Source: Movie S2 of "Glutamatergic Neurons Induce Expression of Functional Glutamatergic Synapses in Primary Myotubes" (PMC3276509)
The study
The authors grow primary mouse embryonic skeletal muscle cells (myotubes) with mouse brain neurons in one dish. Neurons sit inside a Teflon ring and myotubes outside, so that only axons cross the barrier. They study contacts between the two cell types and the transmitter receptors on the muscle.

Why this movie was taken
It belongs to the myotube length (shortening) recordings. It shows a myotube from a coculture, apparently with cortical neurons at 8-9 days. Axons crossing the ring are stimulated with 4-8 V, 200 µs pulses every 2 s. The bath is saline, then curare (blocks acetylcholine receptors), then GYKI 52466 (blocks AMPA-type glutamate receptors) added with curare present, then washout; text in the frames marks at least the washout. Single greyscale transmitted-light view, no fluorescent marker; 20x objective, acquired at 4 frames/s. Stated recording times are 30 s saline, 80 s curare and 60 s GYKI; playback speed, cuts and scale are not given. The paper does not label the other objects in view.

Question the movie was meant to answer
Does the myotube move or change length during axon stimulation, and does this differ between bath conditions?

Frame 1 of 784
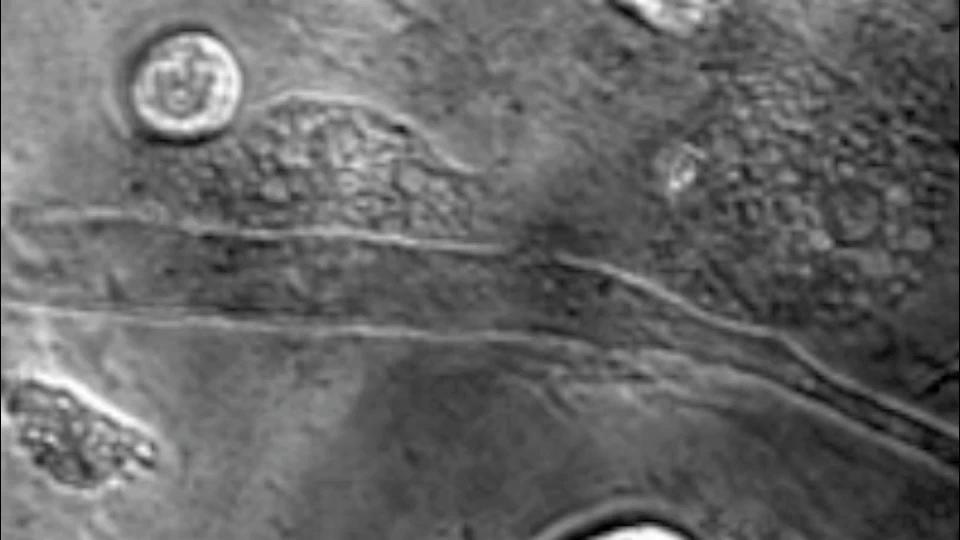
The myotube is a single multinucleate muscle cell, and this experiment asks whether axons can make it shorten and through which receptors. It spans the field as a long tube with two smooth edges, narrowing toward one end. Granular, vacuole-rich flattened cells lie against it, with a rounded cell nearby; these are probably non-muscle or unhealthy cells. I cannot identify an axon or a contact with confidence, although the fine strands along the lower flank could include neurites.

In vertebrate muscle generally, a nerve impulse releases acetylcholine, whose receptors depolarise the membrane. Voltage sensors then open calcium stores, and actin and myosin slide, shortening the cell within a fraction of a second. Cortical projection neurons, however, mostly release glutamate. Curare should therefore stop twitches driven through acetylcholine receptors, while any that persist and then fail in GYKI would point to AMPA receptors. Recovery after washout would argue against simple rundown; spontaneous twitching or direct electrical excitation of the muscle are alternatives to keep in mind.

For now the myotube looks intact and attached, without obvious blebbing or hypercontraction. One still cannot show whether it is resting or mid-twitch, and this is presumably the saline period, so this outline serves only as the length reference.

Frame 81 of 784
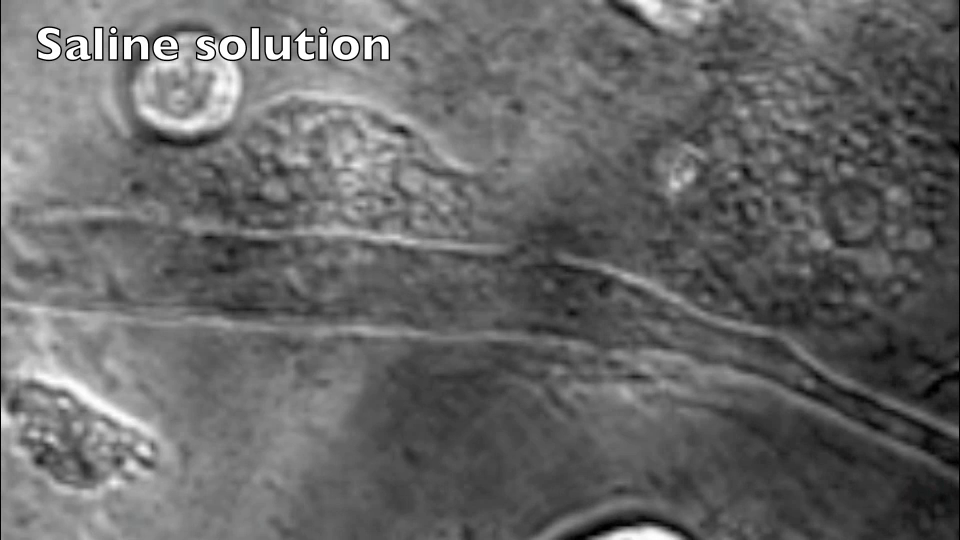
The myotube twitches twice in saline, so this muscle is excitable and can shorten. Each time, its contents near the start of the taper are pulled along the axis toward the narrow end by about one-twentieth of the tube's broad width, then return to the starting position. The broad end follows weakly and the narrow stretch beyond barely moves, so the taper is squeezed together by roughly 1% while the broad part is slightly stretched. The active sarcomeres are therefore probably concentrated in the taper. The bend also shifts sideways toward its inner, lower flank, as a bent cell would when tension pulls it straight.

The two twitches are about 42 frames apart, and each is largely over within 10 to 12 frames. If one follows each 2 s stimulus, the movie shows some 21 frames per second and a twitch lasts about half a second, which suits a single calcium release and its re-uptake rather than a held contraction. At 4 acquired images per second, only two or three images catch each twitch, so its true peak and speed are blurred.

The granular neighbour and the fine strands along the lower flank are tugged with the muscle, so they are attached to it or to the same flexible surface. The regular rhythm fits axon stimulation, but spontaneous beating and direct electrical excitation are not excluded.

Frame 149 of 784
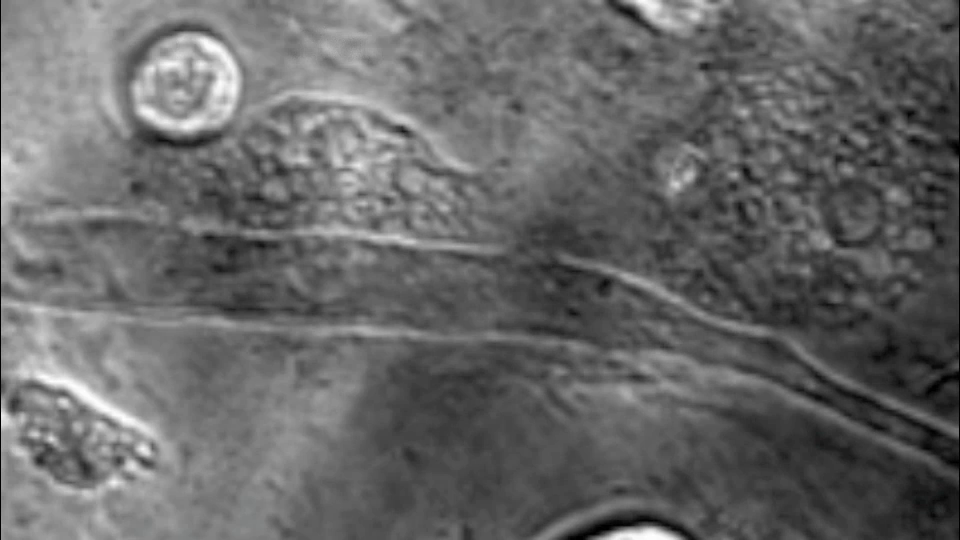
The myotube twitches twice more in saline, with the same strength and in the same place as before. The contents of the taper again slide toward the narrow end, the granular neighbour is tugged after them, and everything falls back. The intervals stay near 44 frames, matching the earlier pair, so the muscle is responding to a regular drive without fatigue or failure over four twitches.

Between twitches it returns to nearly its original length, so calcium is cleared well before the next impulse and tension does not add up. At the end of this stretch the last twitch is not quite over: the taper still lags its rest position by about a fifth of the peak movement. That slow tail probably reflects the last calcium being pumped away and the stretched cell and substrate recoiling.

The saline label has gone by the end, but no new bath is named yet. These four twitches show that the muscle works before any blocker, not which transmitter receptor drives it.

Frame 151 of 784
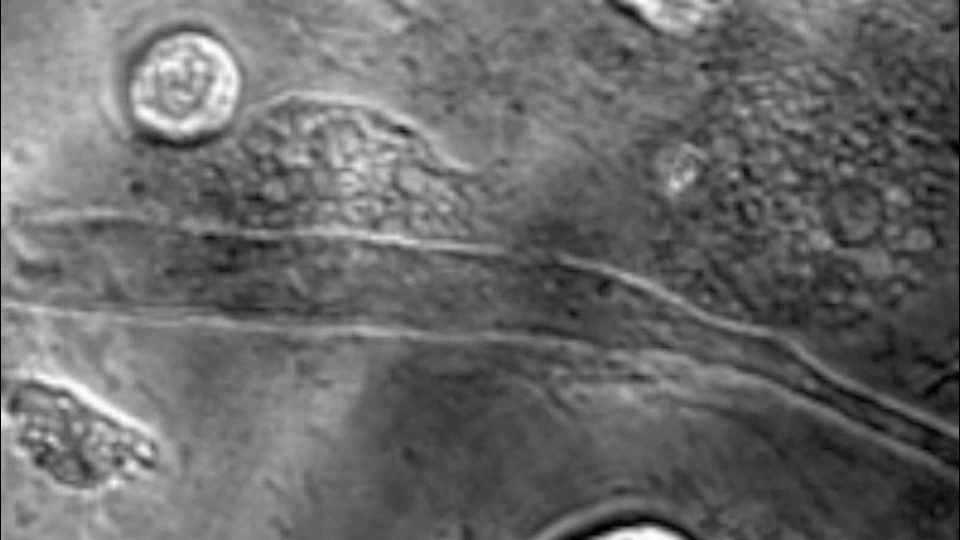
The myotube is finishing its relaxation and does not start a new twitch. Its taper still lags the rest position by about a fifth of a twitch, and that hardly changes across this very short interval.

The rounded cell, in contrast, steps sideways by about one-hundredth of its own diameter, together with the vacuolated cell below the myotube and the background shading, while the muscle stays almost still. A twitch moves the muscle most and the rounded cell least, so this is the wrong pattern for a contraction. A small join in the recording explains it better.

The quiet says nothing about receptors, because the interval is far shorter than the 42 to 46 frames between twitches and no new bath is labelled.

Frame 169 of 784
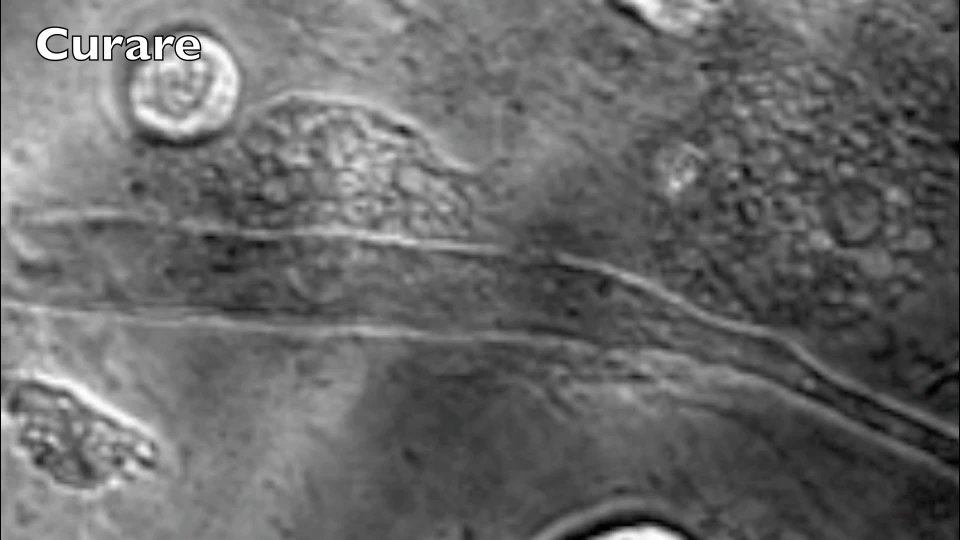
The myotube completes a slow relaxation as the curare label appears, and no twitch occurs. Its taper drifts back from about a fifth of a twitch toward rest, as expected while remaining calcium is cleared and the cell recoils elastically.

Curare in general competes with acetylcholine for the muscle's receptors without opening them, so it should remove any twitch driven by acetylcholine and leave glutamate receptors free to excite the muscle. This stretch cannot test that. It lasts only 18 frames, less than half the spacing between the saline twitches, so even an unblocked muscle would probably be resting here. The label also fades in during continuous footage, so it does not by itself prove that curare has reached the cell.

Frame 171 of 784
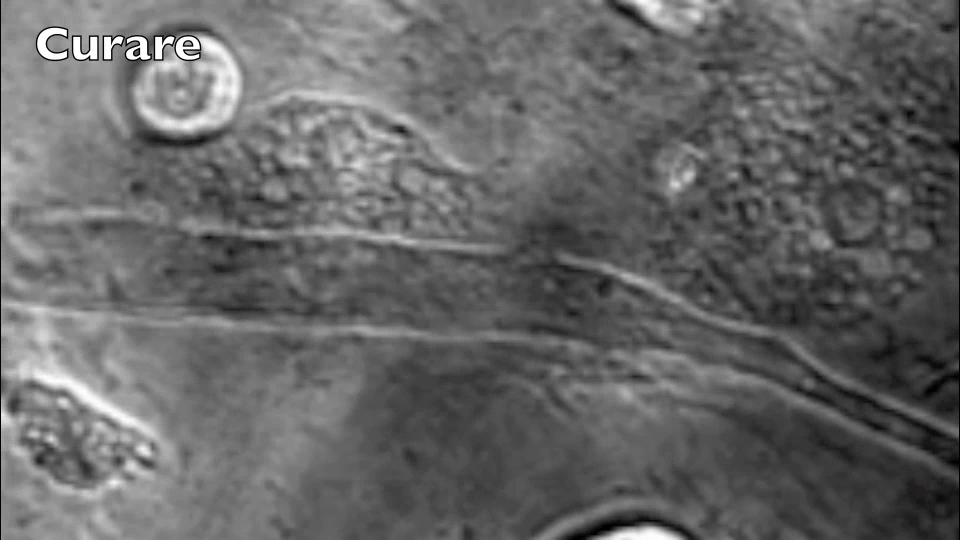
The myotube does not twitch here; the recording jumps. The rounded cell shifts along the tube's axis by more than one-hundredth of its diameter and the background shading changes in the same step, while the muscle moves far less. A contraction would have moved the taper most.

After the jump, the rounded cell, the vacuolated neighbours and the myotube all sit almost exactly where they were in the opening images of the saline period. The rounded cell has therefore not been tugged or washed loose, and no physiological cause is needed for its shift.

The muscle enters this curare-labelled clip relaxed and at its original length. Whether curare stops the twitches depends on what it does at the next expected beat.

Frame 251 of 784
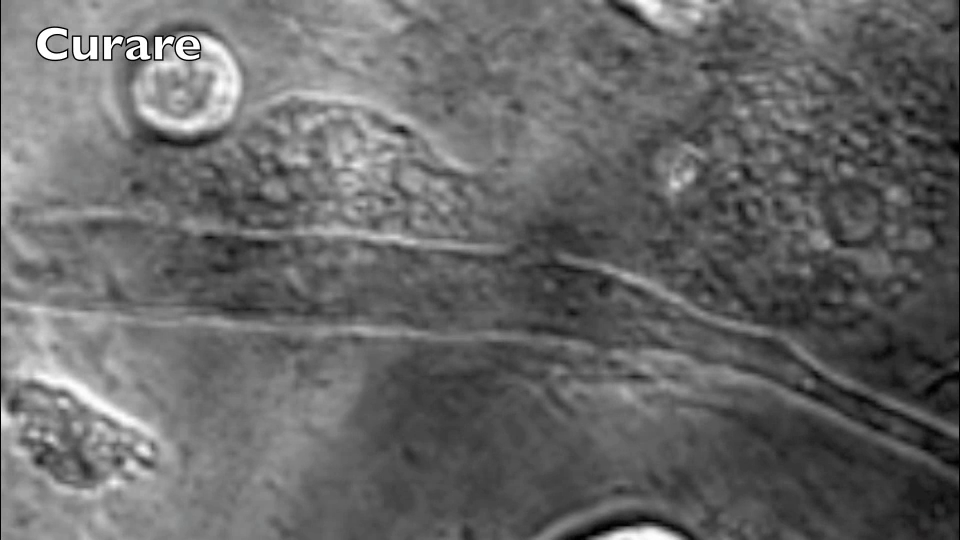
The myotube twitches twice under the curare label, as strongly as in saline. The taper again slides about one-twentieth of the tube's width toward the narrow end, drags the granular neighbour with it and relaxes within 10 to 12 frames; the two peaks are 42 frames apart. Taken at face value, the drive does not need acetylcholine receptors, because curare should have closed them. Another receptor such as the AMPA type, direct electrical excitation, spontaneous beating or incomplete block could each keep the muscle going.

There is a serious reservation. This footage matches the saline footage image by image: the twitches fall at the same intervals, the rounded cell wanders along the same path, and the faint texture fluctuations between twitches coincide. Separate recordings should not do that, so the same images appear to be shown under both labels. The equal strength cannot then count as an independent comparison, and I cannot tell from the movie which bath these images came from.

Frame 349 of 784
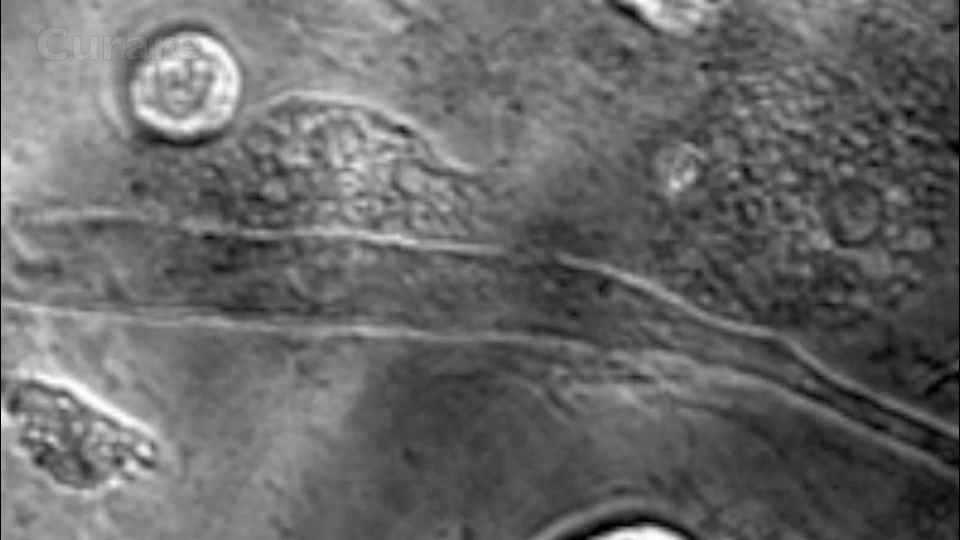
The myotube twitches twice more at full strength under the curare label, and a further movement is just beginning as the label fades. The taper again slides toward the narrow end by about one-twentieth of the tube's width and recoils, with peaks some 44 frames apart. As labelled, acetylcholine receptors are not needed for this drive, and the muscle relaxes well between beats, with no calcium overload or contracture.

The first part of this stretch still follows the saline images step for step, down to the same twitch spacing and the same slow drift of the rounded cell, so those two twitches probably repeat the saline footage. They cannot independently show that curare was ineffective. After them the recording simply runs on beyond the point where the saline version had jumped.

The movement starting at the end is on time for the next beat, so the drive keeps its rhythm. Its size cannot yet be judged, and no AMPA blocker label is visible at this moment.

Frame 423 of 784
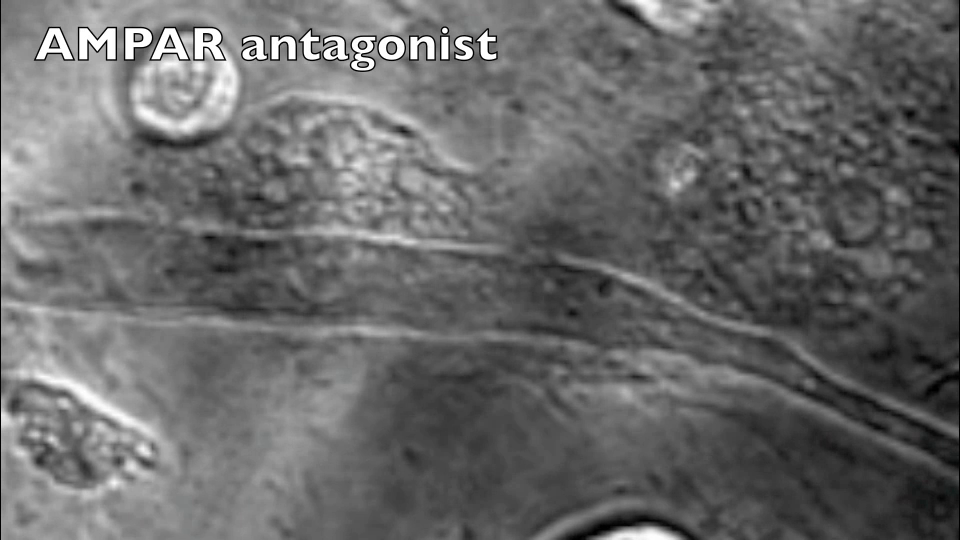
The myotube still twitches on schedule as the AMPA receptor blocker is announced, but two successive twitches are only about half as large as before. The taper moves less and the granular neighbour is tugged less, while the spacing stays at 42 to 44 frames. The stimulus rhythm has therefore not failed; each beat now produces less shortening. The second weak twitch is slightly larger than the first, and relaxation is drawn out.

This is what partial block could look like. GYKI 52466 acts away from the glutamate-binding site and stops binding from opening the channel, and its block of neuronal AMPA receptors develops within several hundred milliseconds (PMC4168215), so arrival of the drug in the bath would set the pace. A smaller summed depolarisation could recruit fewer sarcomeres. Elsewhere, muscle reinnervated by glutamatergic brain axons became insensitive to nicotinic blockers but sensitive to AMPA blockers (PMC6770210).

Other readings remain. Four images per second could miss the peaks, and fatigue could weaken the muscle. The label also fades in over footage that runs on from the curare section without a break, so I cannot be sure that the drug is present. GYKI may also quiet the neurons themselves.

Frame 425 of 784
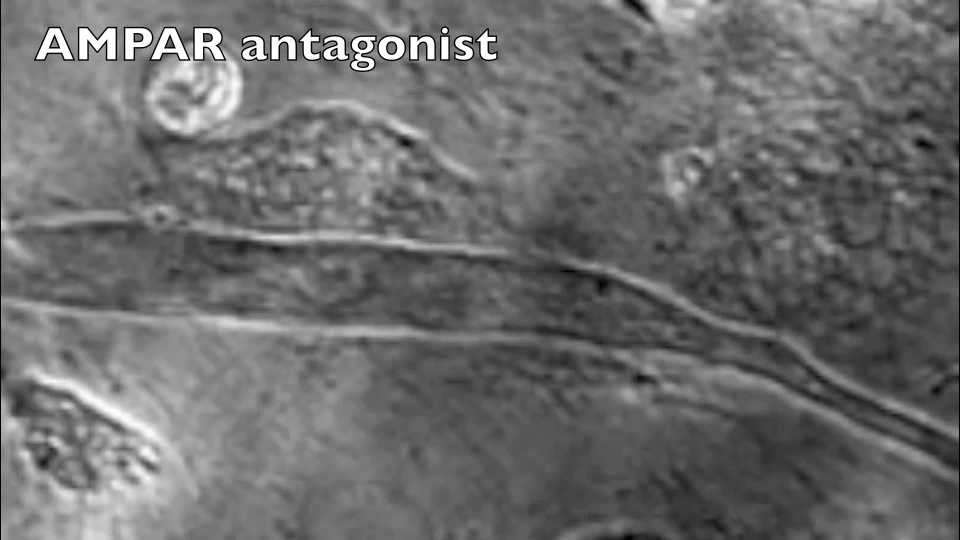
The myotube did not twitch here; the recording jumps to a different moment. All the cells shift together by a similar small amount and the focus changes, so the rounded cell, the granular cell's border and the distant small body all look different at once. A twitch would have moved mainly the taper. Across the jump the muscle keeps its smooth edges, its taper and roughly its width, so the AMPA receptor blocker has caused no visible contracture or collapse.

The ring-like body on the upper edge has become much clearer, which fits the new focus. It could be a vesicle, bleb or debris, and I cannot call it a synapse. The granular cell's altered border could likewise be focus, or slow spreading or retraction during the gap.

Unlike the jump early in the curare label, this one leads to footage that looks new. The weak twitches just before it belonged to a recording that ran on from the curare section; the muscle's response in this new clip is what now tests the double block.

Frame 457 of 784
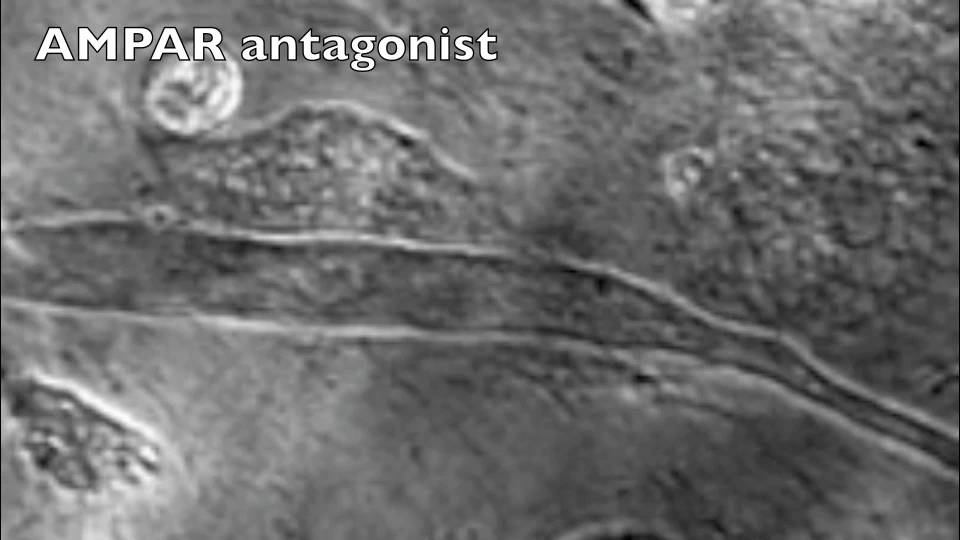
The myotube rests under the combined receptor block, with no twitch at any moment in this stretch. The taper, which moved by a twentieth of the tube's width at each earlier beat, now shows no more than a slight slow drift shared with the cells around it. The ring-like body, the dark granule near the taper and the granular neighbours keep their spacing.

The stretch lasts 32 frames, somewhat less than the 42 to 46 frames between earlier twitches. If playback is unchanged, one beat would probably have been due, but not certainly. The stillness is thus an early sign that the drive has failed, and it fits closed acetylcholine and AMPA receptors. Silent axons, fatigue or a pause in stimulation would look the same.

No contracture accompanies the quiet, so resting calcium probably remains low.

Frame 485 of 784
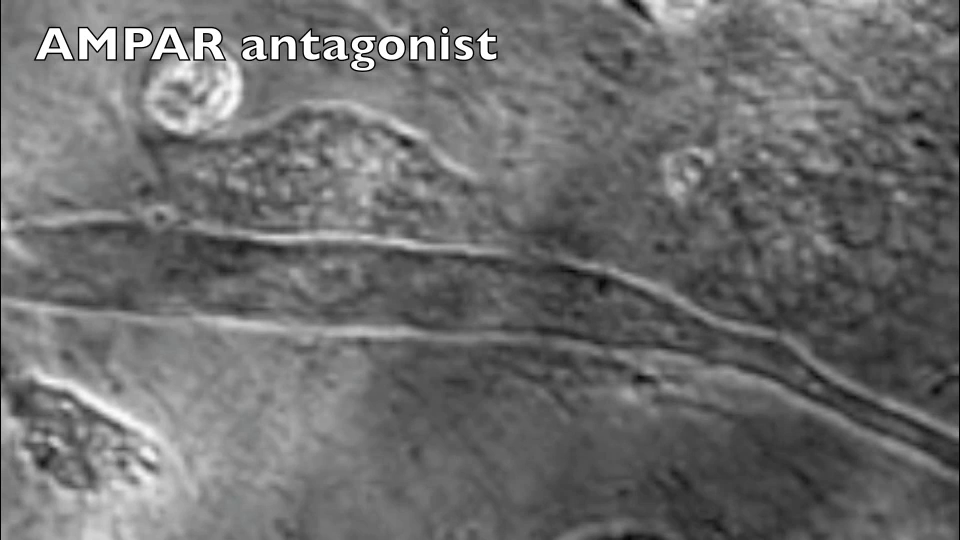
The myotube has now missed at least one beat. The clip has run 60 frames since the jump, longer than any earlier gap between twitches, and the taper has stayed still throughout, with neither a full twitch nor one of the half-sized kind. The granular neighbours, which were tugged at every earlier twitch, stay put too.

The switch from weakened twitches to none fits AMPA receptors being blocked while curare keeps the acetylcholine receptors closed: axons could still fire and release transmitter without depolarising the muscle enough to reach its calcium stores. If the electrical pulses had been exciting the muscle directly, they should have continued to do so, because neither drug blocks the muscle's own action potential; that explanation is now weaker, provided stimulation is still running.

Stimulation itself is not visible, so silent axons or a fatigued muscle remain possible. The steady outline argues against contracture or swelling caused by the drugs.

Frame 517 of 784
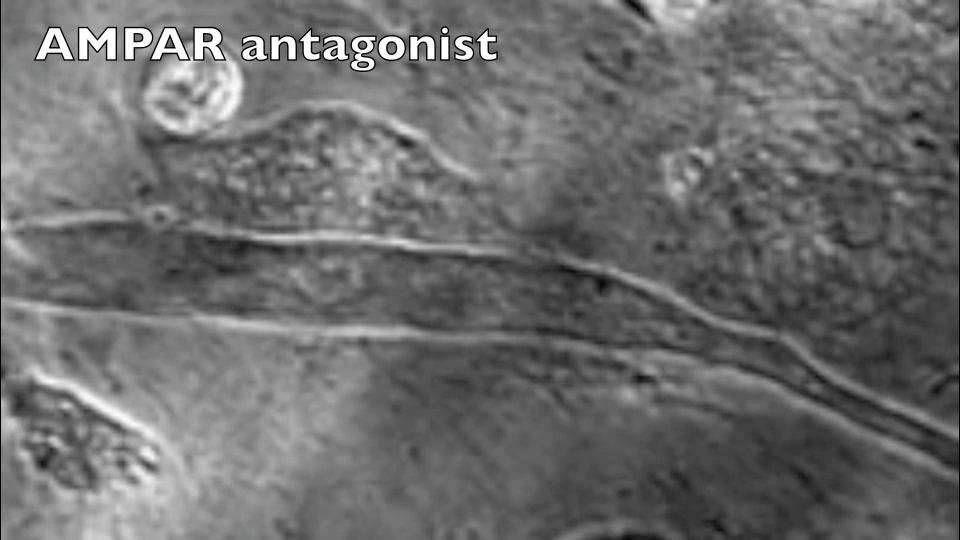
The myotube did not visibly change under the combined acetylcholine and AMPA receptor block. By now 92 frames have passed since the jump, about two twitch intervals, and the taper has shown no movement in any of them. Only a slow, shared drift of the scene remains.

Glutamate could in principle still reach other receptors. GYKI 52466 belongs to a drug class with very low potency at kainate receptors (PMC9916396), and it is known to spare NMDA receptors. If the muscle has either, they do not depolarise it enough here to produce even a twitch a tenth of the earlier size. That fits AMPA receptors carrying most of the excitation, although loss of drive upstream, in the axons or the neurons, would give the same quiet.

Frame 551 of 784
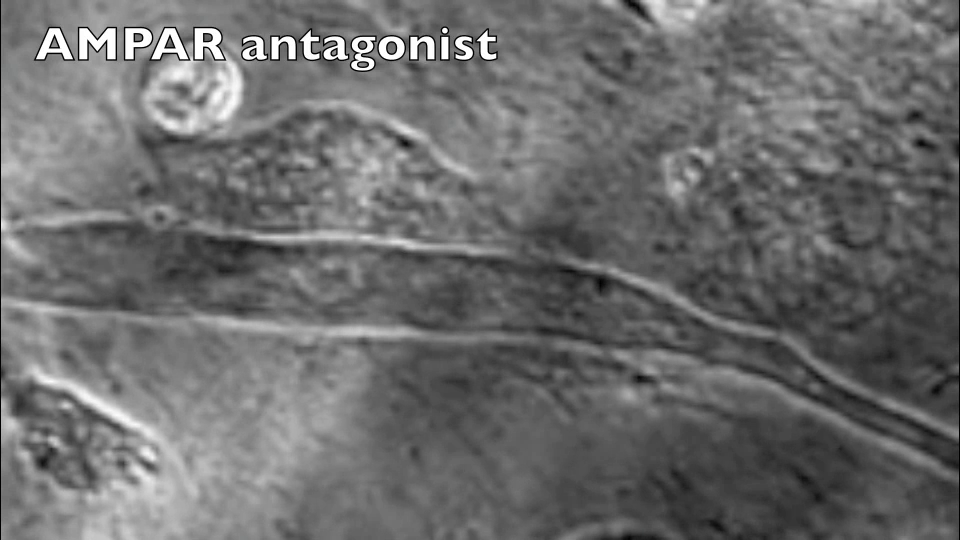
The myotube stays relaxed under the combined block, now for 126 frames, close to three of the earlier twitch intervals. The taper, the ring-like body and the granular neighbours show no beat of any kind.

A single missed contraction could be chance; a run of them means the coupling from stimulus to muscle has stopped. Because the quiet covers the whole cycle rather than a few phases of it, ordinary twitches cannot be hiding between the moments compared, although a movement caught by none of the four acquired images per second would still escape.

Receptor block is the simplest reading. Spontaneous beating is less likely to have been the earlier drive, unless these drugs or the passage of time also stopped it. Silent axons and an unresponsive muscle are not separated from block by stillness alone.

